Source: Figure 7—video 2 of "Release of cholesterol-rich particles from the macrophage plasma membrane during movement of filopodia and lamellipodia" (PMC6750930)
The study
Earlier work found ~30-nm cholesterol-containing particles on the substrate around cultured macrophages. The authors combine live-cell imaging with scanning electron microscopy (SEM) and NanoSIMS of the same cells to ask how the particles arise and which cholesterol pools they contain.

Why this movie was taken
It is the live-imaging part of a correlative experiment on a vehicle-treated (DMSO) control mouse peritoneal macrophage, on iridium- and poly-D-lysine-coated gridded glass in medium with 10% FBS. Single panel, greyscale, no fluorescent marker; 20× objective, 37 °C, 5% CO2. One image every 5 min for 24 h; no clock or scale bar is visible in the first and last frames. The cholesterol-binding probes were added only after filming. A white dashed box marks the area later imaged by SEM and NanoSIMS; a red arrow, if it appears, marks a region of interest at the cell. Unsure: the video caption links it to figure supplement 2, but the legend of supplement 1 cites this video.

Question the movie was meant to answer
How do the macrophage and its edges behave over 24 h, particularly in the area later examined by SEM and NanoSIMS?

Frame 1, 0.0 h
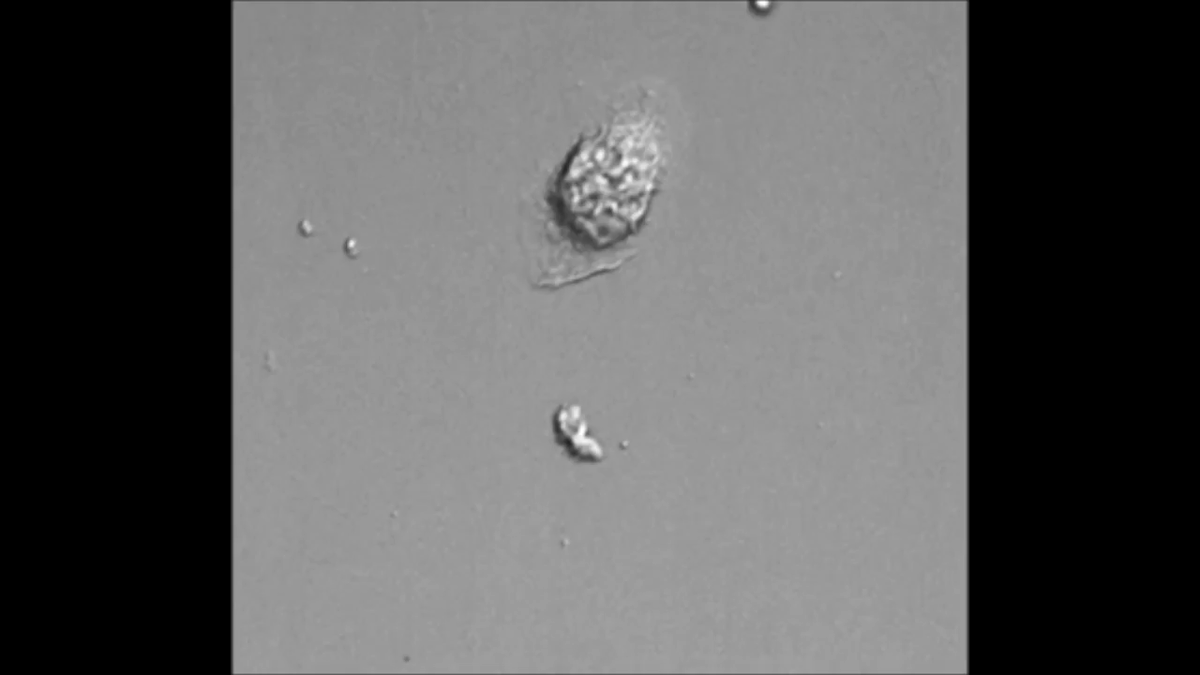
A single mouse peritoneal macrophage is attached and spread on coated glass, with no close neighbours apart from a small, compact refractile body that could be a shrunken cell or debris. Its thick central body holds the nucleus and many vesicles, probably endosomes, lysosomes and lipid droplets, which give it a coarse, granular relief in this unlabelled image. Thin lamellae spread from two opposite ends. One fades smoothly into the substrate, while the other ends in a sharp raised rim, probably a ruffle or upfolded edge. The cell is therefore already adherent and polarised, though one frame cannot say which end leads.

In macrophages generally, actin polymerisation pushes lamellipodia outward, integrin-based adhesions anchor them to the substrate, and actomyosin contraction pulls edges back. A retracting edge that stays stuck can leave membrane behind, one plausible source of the ~30-nm cholesterol-containing particles. Those are far too small to resolve here, so the movie can only record where edges advanced and withdrew, for matching with later SEM and NanoSIMS. As DMSO is only the vehicle, the cell should show baseline edge behaviour with its actin machinery free to work.

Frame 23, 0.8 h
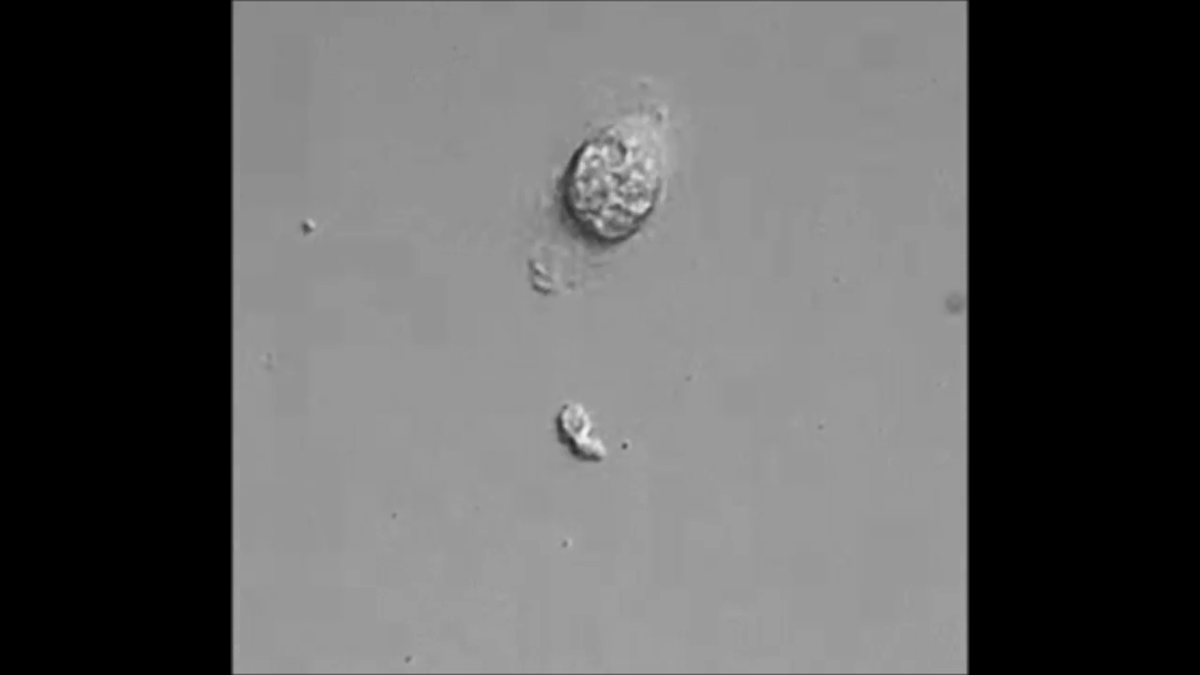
The macrophage is ruffling vigorously without travelling: its body stays in place while the lamella facing the small refractile body is remodelled from one frame to the next. The sharp rim along its far edge gives way within about 10 minutes to a raised fold along the adjoining side. The lamella then flattens until its border is barely visible, folds again at its outer corner, and now carries only a small cluster of short ridges there. This turnover supports reading the rim as a ruffle rather than a fixed edge. The opposite lamella also forms small, brief folds.

In macrophages, such ruffles arise when Rac and Arp2/3 build branched actin at an edge that is not firmly anchored, so it lifts and folds back. Some ruffles close into macropinosomes, but none can be identified here. The cell body now looks slightly rounder and smoother, perhaps from mild contraction. Because the flattened lamella is so faint, its fading does not prove withdrawal. The refractile body is unchanged, which favours debris or a dead cell.

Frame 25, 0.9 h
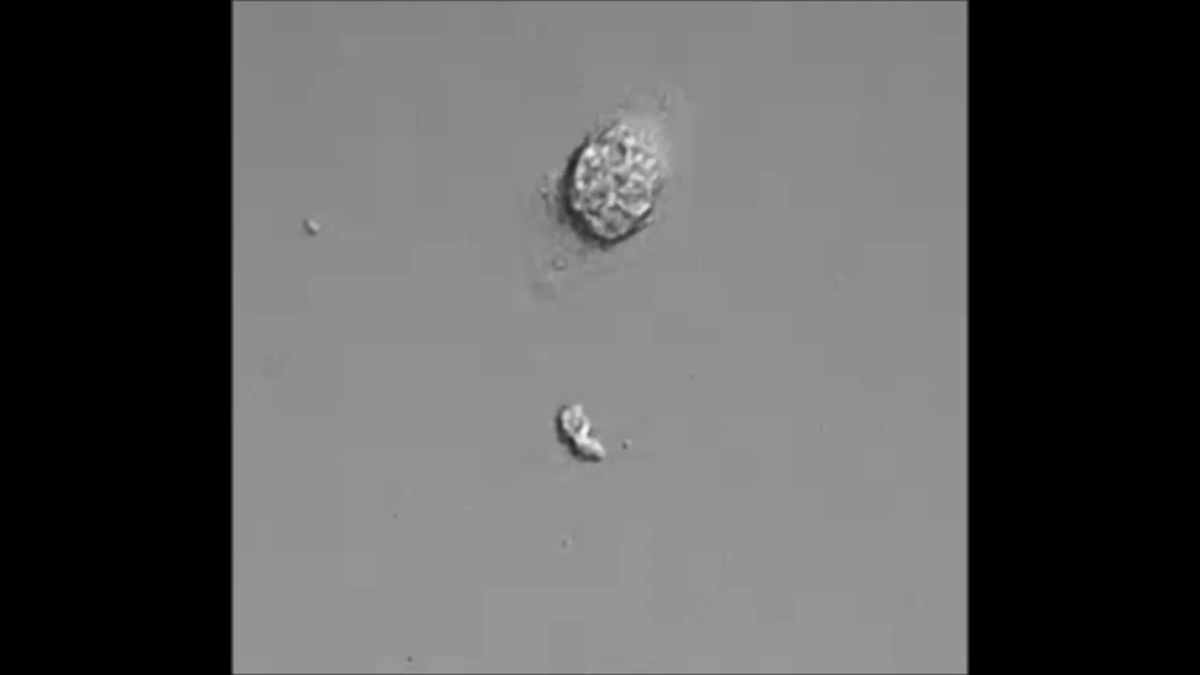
The macrophage has taken down the ruffle at the outer corner of the lamella facing the refractile body, and may have internalised part of it. Within one 5-minute interval the cluster of ridges flattens to a faint patch, and a small, round, ring-like structure appears between that patch and the cell body. Its position and timing, and a size of roughly a seventh of the body's width, would suit a macropinosome. In macrophages these form when a ruffle curls over and seals around medium, and they then move inward while shrinking or fusing with endosomes. This is the first candidate in the movie, but a single frame cannot exclude a small circular ruffle or a bleb, and a slight focus shift also softens fine detail. Inward movement would support uptake.

Small folds now stand up along the adjoining flank, while the fold on the opposite lamella has subsided, so ruffling shifts around the periphery. The cell body stays in place, and no lasting advance or withdrawal is evident.

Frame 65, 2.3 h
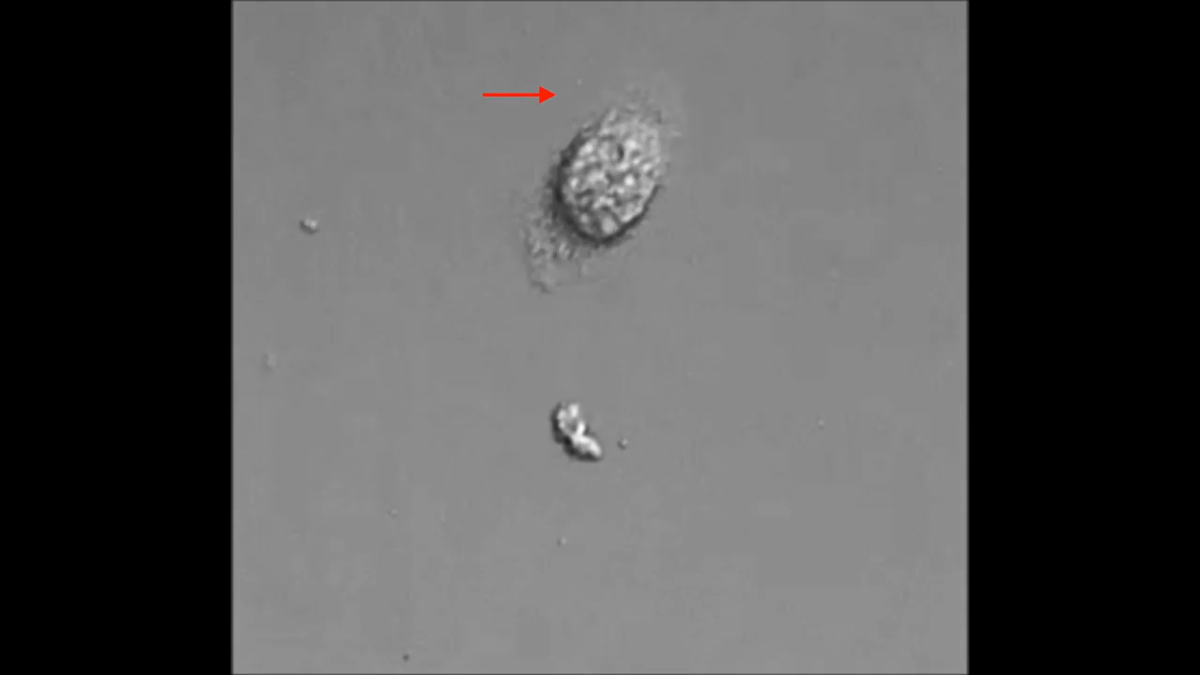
The macrophage keeps extending, folding and flattening thin membrane around an anchored body, so its edges turn over in minutes while the cell goes nowhere. On the flank beside the lamella facing the refractile body, a branched ruffle rises by 1.1 h and is reduced to a single ridge by 1.3 h. That ridge stands apart from the body, so it probably rides on a sheet too thin to give contrast. By 1.6 h the same lamella is broad, with a curved, folded rim. It is redrawn again by 2.1 h, the opposite lamella having folded up at 2.0 h, and by 2.3 h both are low and granular. Rac-driven actin bursts alternating with disassembly or contraction would explain this cycling.

The ring-like candidate macropinosome is gone by 1.1 h without visible inward movement, so uptake remains unsupported. The arrow now points from bare substrate toward the near margin of the opposite lamella. There, folds come and go inside a faint outer border that has neither advanced nor withdrawn clearly.

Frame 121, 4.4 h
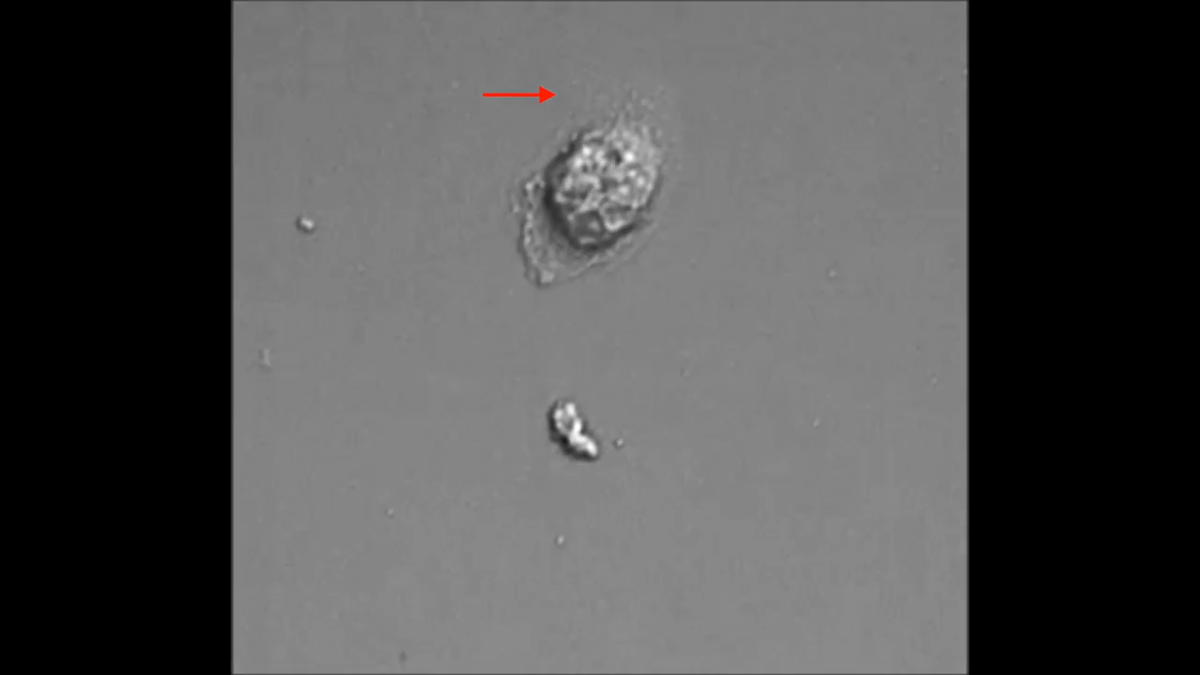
The macrophage repeatedly rebuilds the lamella facing the refractile body over nearly the same patch of substrate, with several rounds of ruffling rather than one slow build-up. A folded rim rises by 2.4 h and is largely lost by 2.6 h. Folds and then a sharp rim return by 2.8 h and sink again by 3.0 h. Two sharp-rimmed lobes stand at 3.1 h, one at the outer corner and one on the adjoining flank, suggesting neighbouring bursts of Rac-driven actin assembly. By 3.4 h the sheet is thin and wide; by 3.6 h a tuft dominates its outer corner. Ruffling appears on both flanks by 4.1 h, and by 4.4 h a broad, rimmed lamella is back.

The outer corner reappears in almost the same place, and a raised fold also returns repeatedly at the flank. Adhesions there probably persist or re-form while the edge between them turns over. This substrate may therefore be visited many times, although fading of so thin a sheet still cannot prove detachment.

The thick body changes shape slightly but stays in place. Thin, granular membrane still reaches as far beyond its opposite end as at the start, so no edge withdrawal is resolved near the arrow.

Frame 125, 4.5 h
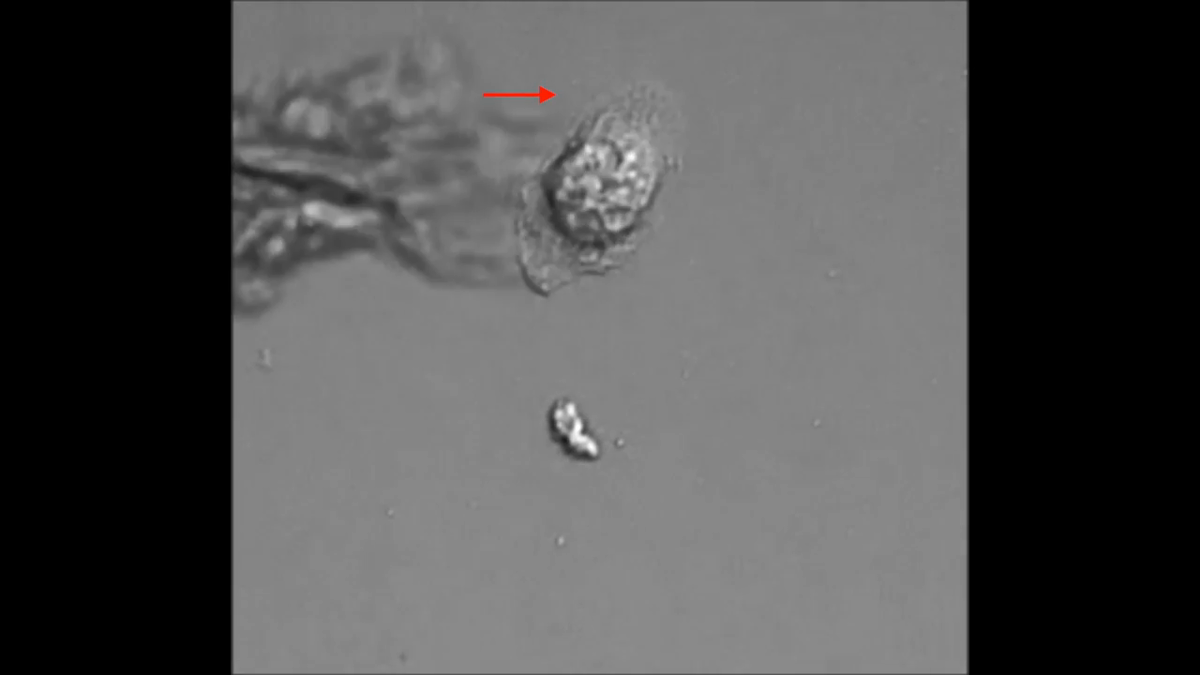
The macrophage keeps remodelling its edges while a large, out-of-focus mass arrives beside it. About three body widths of the mass come into view within one image interval, far too fast for a macrophage to spread or crawl in. It is also blurred while the macrophage stays sharp, so it lies mostly above the substrate. It is most likely a drifting clump of debris or detached cells, though its identity is uncertain. It reaches the near flank of the macrophage in projection, but contact or uptake cannot be judged, and it hides any thin membrane there.

The lamella facing the refractile body has lost its thick, scalloped rim and become smoother, with its outer corner slightly farther out, consistent with a ruffle settling into a flat protrusion. The opposite lamella, near the arrow, now carries fine ridges and granular folds, probably from renewed actin assembly. The body stays in place, so there is no sign yet of a directed response to the mass.

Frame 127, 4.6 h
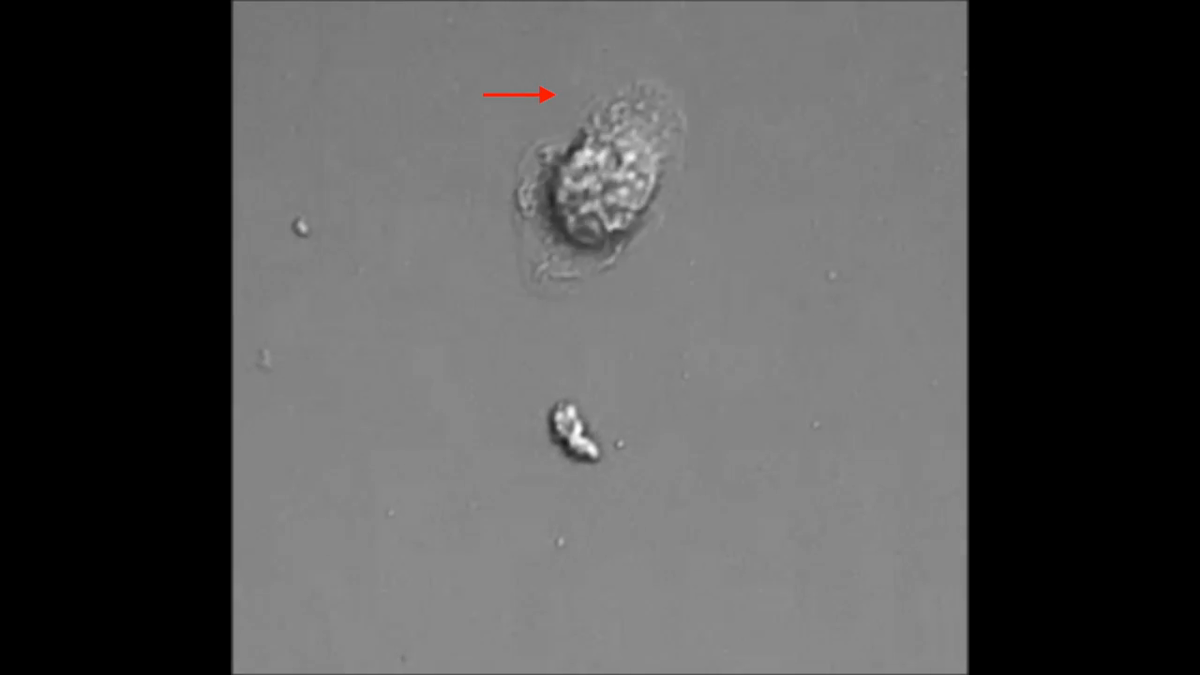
The macrophage stays anchored as the mass moves away within about 5 minutes, which supports a loosely floating clump. Its body, lamellae and neighbouring refractile body hold their places, with no sign of tearing or gross uptake. The small refractile particle that lay on the substrate before the mass arrived is still there, so the clump passed over it without sweeping it away. This fits a mass floating above the substrate rather than scraping across it.

The lamella facing the refractile body has lost its pointed, raised outer corner. A faint, rounded border now lies at about the same distance from the body, with short ridges set inside it. The sheet has therefore probably flattened rather than withdrawn, with ruffles folding back or moving inward over its upper surface, as macrophage ruffles often do. The flank the mass overlapped shows a similar thin margin around a compact, looped fold. Such folds can precede macropinocytosis, but no closed vesicle is resolved.

The opposite lamella is coarser and more granular, probably from fresh ruffling, and no clear withdrawal appears near the arrow.

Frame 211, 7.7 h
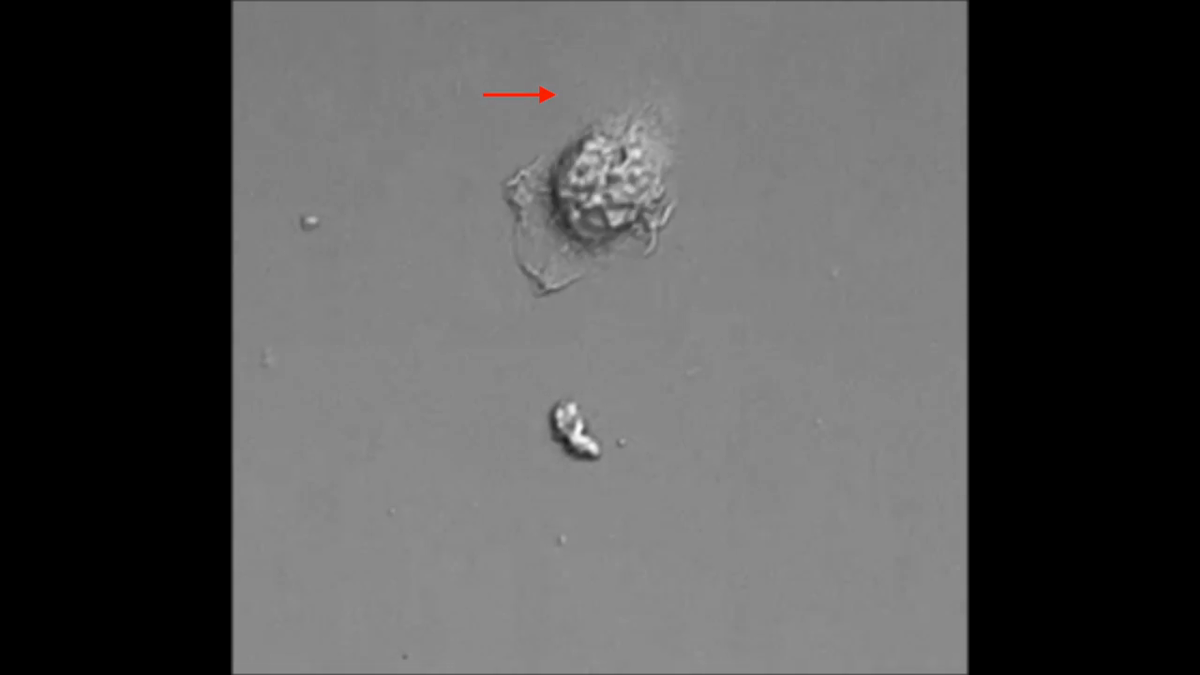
The macrophage takes down and rebuilds the lamella facing the refractile body many times over the same ground, its body staying in place. A raised outer corner is back at once, by 4.7 h, and stands again at 5.1 h; at 6.1 h only a small flank tuft and faint remnants stand out. A long rim at 6.6 h sinks into a low, granular patch by 6.8 h, then membrane rises as a scalloped border at 7.0–7.1 h and is down to tufts again by 7.6 h. Few ruffles outlast an image or two, so actin assembly here comes in short bursts. By 7.7 h the edge bows slightly inward between the outer corner and a pointed corner on the flank. That shape suggests adhesions holding the corners while membrane tension or actomyosin draws in the span between them, supporting persistent or re-forming anchor sites at both.

The opposite lamella folds at its far end at 7.1 h. By 7.7 h its clearest texture lies closer to a rounder body, but faint membrane still reaches nearly as far out, so flattening is more likely than withdrawal. A branched ruffle rises on the far flank. The arrowed substrate shows no resolved edge crossing.

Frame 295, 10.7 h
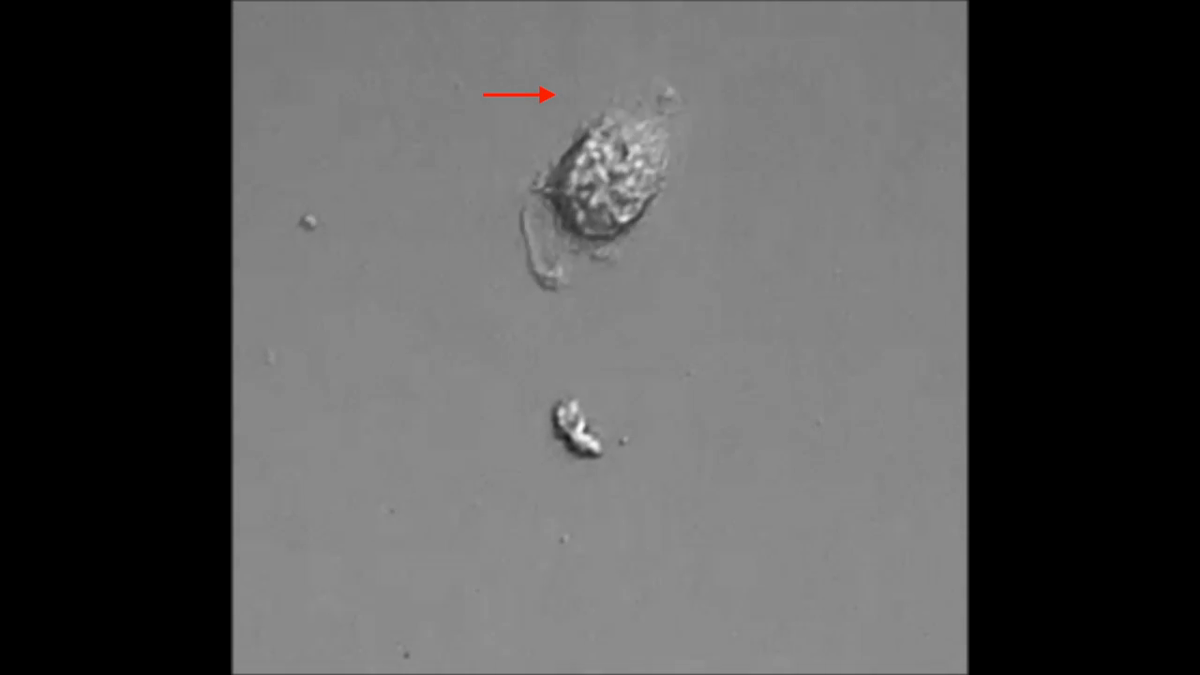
The macrophage rebuilds the lamella facing the refractile body without travelling, and the sheet keeps returning between the same two corners. Nested ridges fold across it at 8.1–8.2 h, probably where actin-rich ruffles rise or collapse back, and by 8.7 h a short lobe stands out at the outer corner. A fold rises again at the flank corner by 8.9 h. A broad, smooth-rimmed sheet is back by 9.7 h and an edge again spans from flank to outer corner at 9.8 h, before the sheet breaks into fragments by 10.2–10.3 h and ends as one narrow, curved ridge. The outer corner is the strongest and steadiest of these sites. The flank corner flares less strongly but in nearly the same place, so long-lived or re-forming adhesions are plausible at both.

The branched ruffle on the far flank is lost by 9.7 h, leaving that side smooth. Folds stand far out on the opposite lamella by 8.2 h, in keeping with a sheet that stays spread between ruffles. The body now tapers toward that end, where a small raised tuft, probably a local ruffle, sits beyond the granular membrane. No edge is resolved crossing the arrowed substrate.

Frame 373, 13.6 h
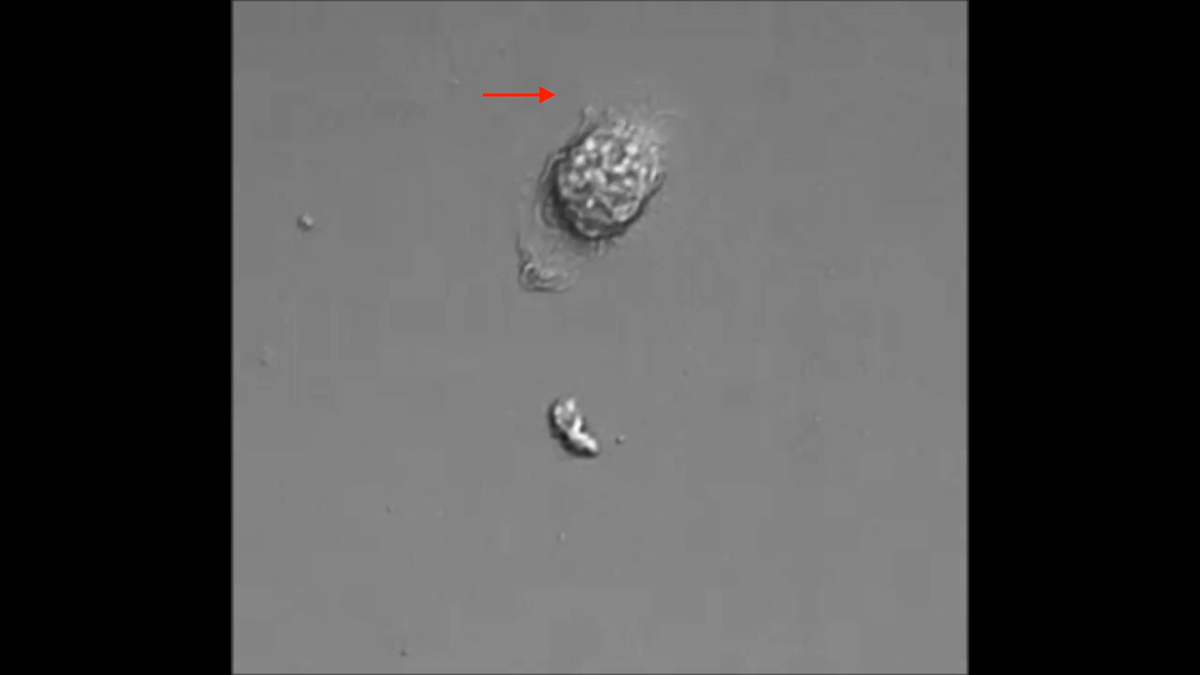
The macrophage goes on cycling its thin membrane around an anchored body, and the same outer corner of the lamella facing the refractile body survives each round. The largest burst comes first: at 10.9 h raised membrane runs from the outer corner along the whole free edge and ends in a bold loop on the far flank, probably a wave of Rac-driven actin assembly passing along the margin. Within about one image interval this collapses to a short corner ridge with folds drawn against the body. Low folds remain by 11.2 h, and the sheet is faint by 11.7 h, when small looped folds sit beside the body. An edge spans the sheet again at 12.6 h, with the flank corner raised once more, and by 13.6 h nested folds are stacked on the outer corner.

A rounded protrusion on the far flank at 13.1 h is gone by 13.3 h; it could be a bleb or a compact ruffle.

At the opposite end, the raised tuft gives way by 11.6 h to a smooth, curved margin, suggesting a ruffle that flattened on a still-spread sheet. The body ends rounder, and a small fold stands nearer the arrow, but no edge resolvably crosses the marked substrate.

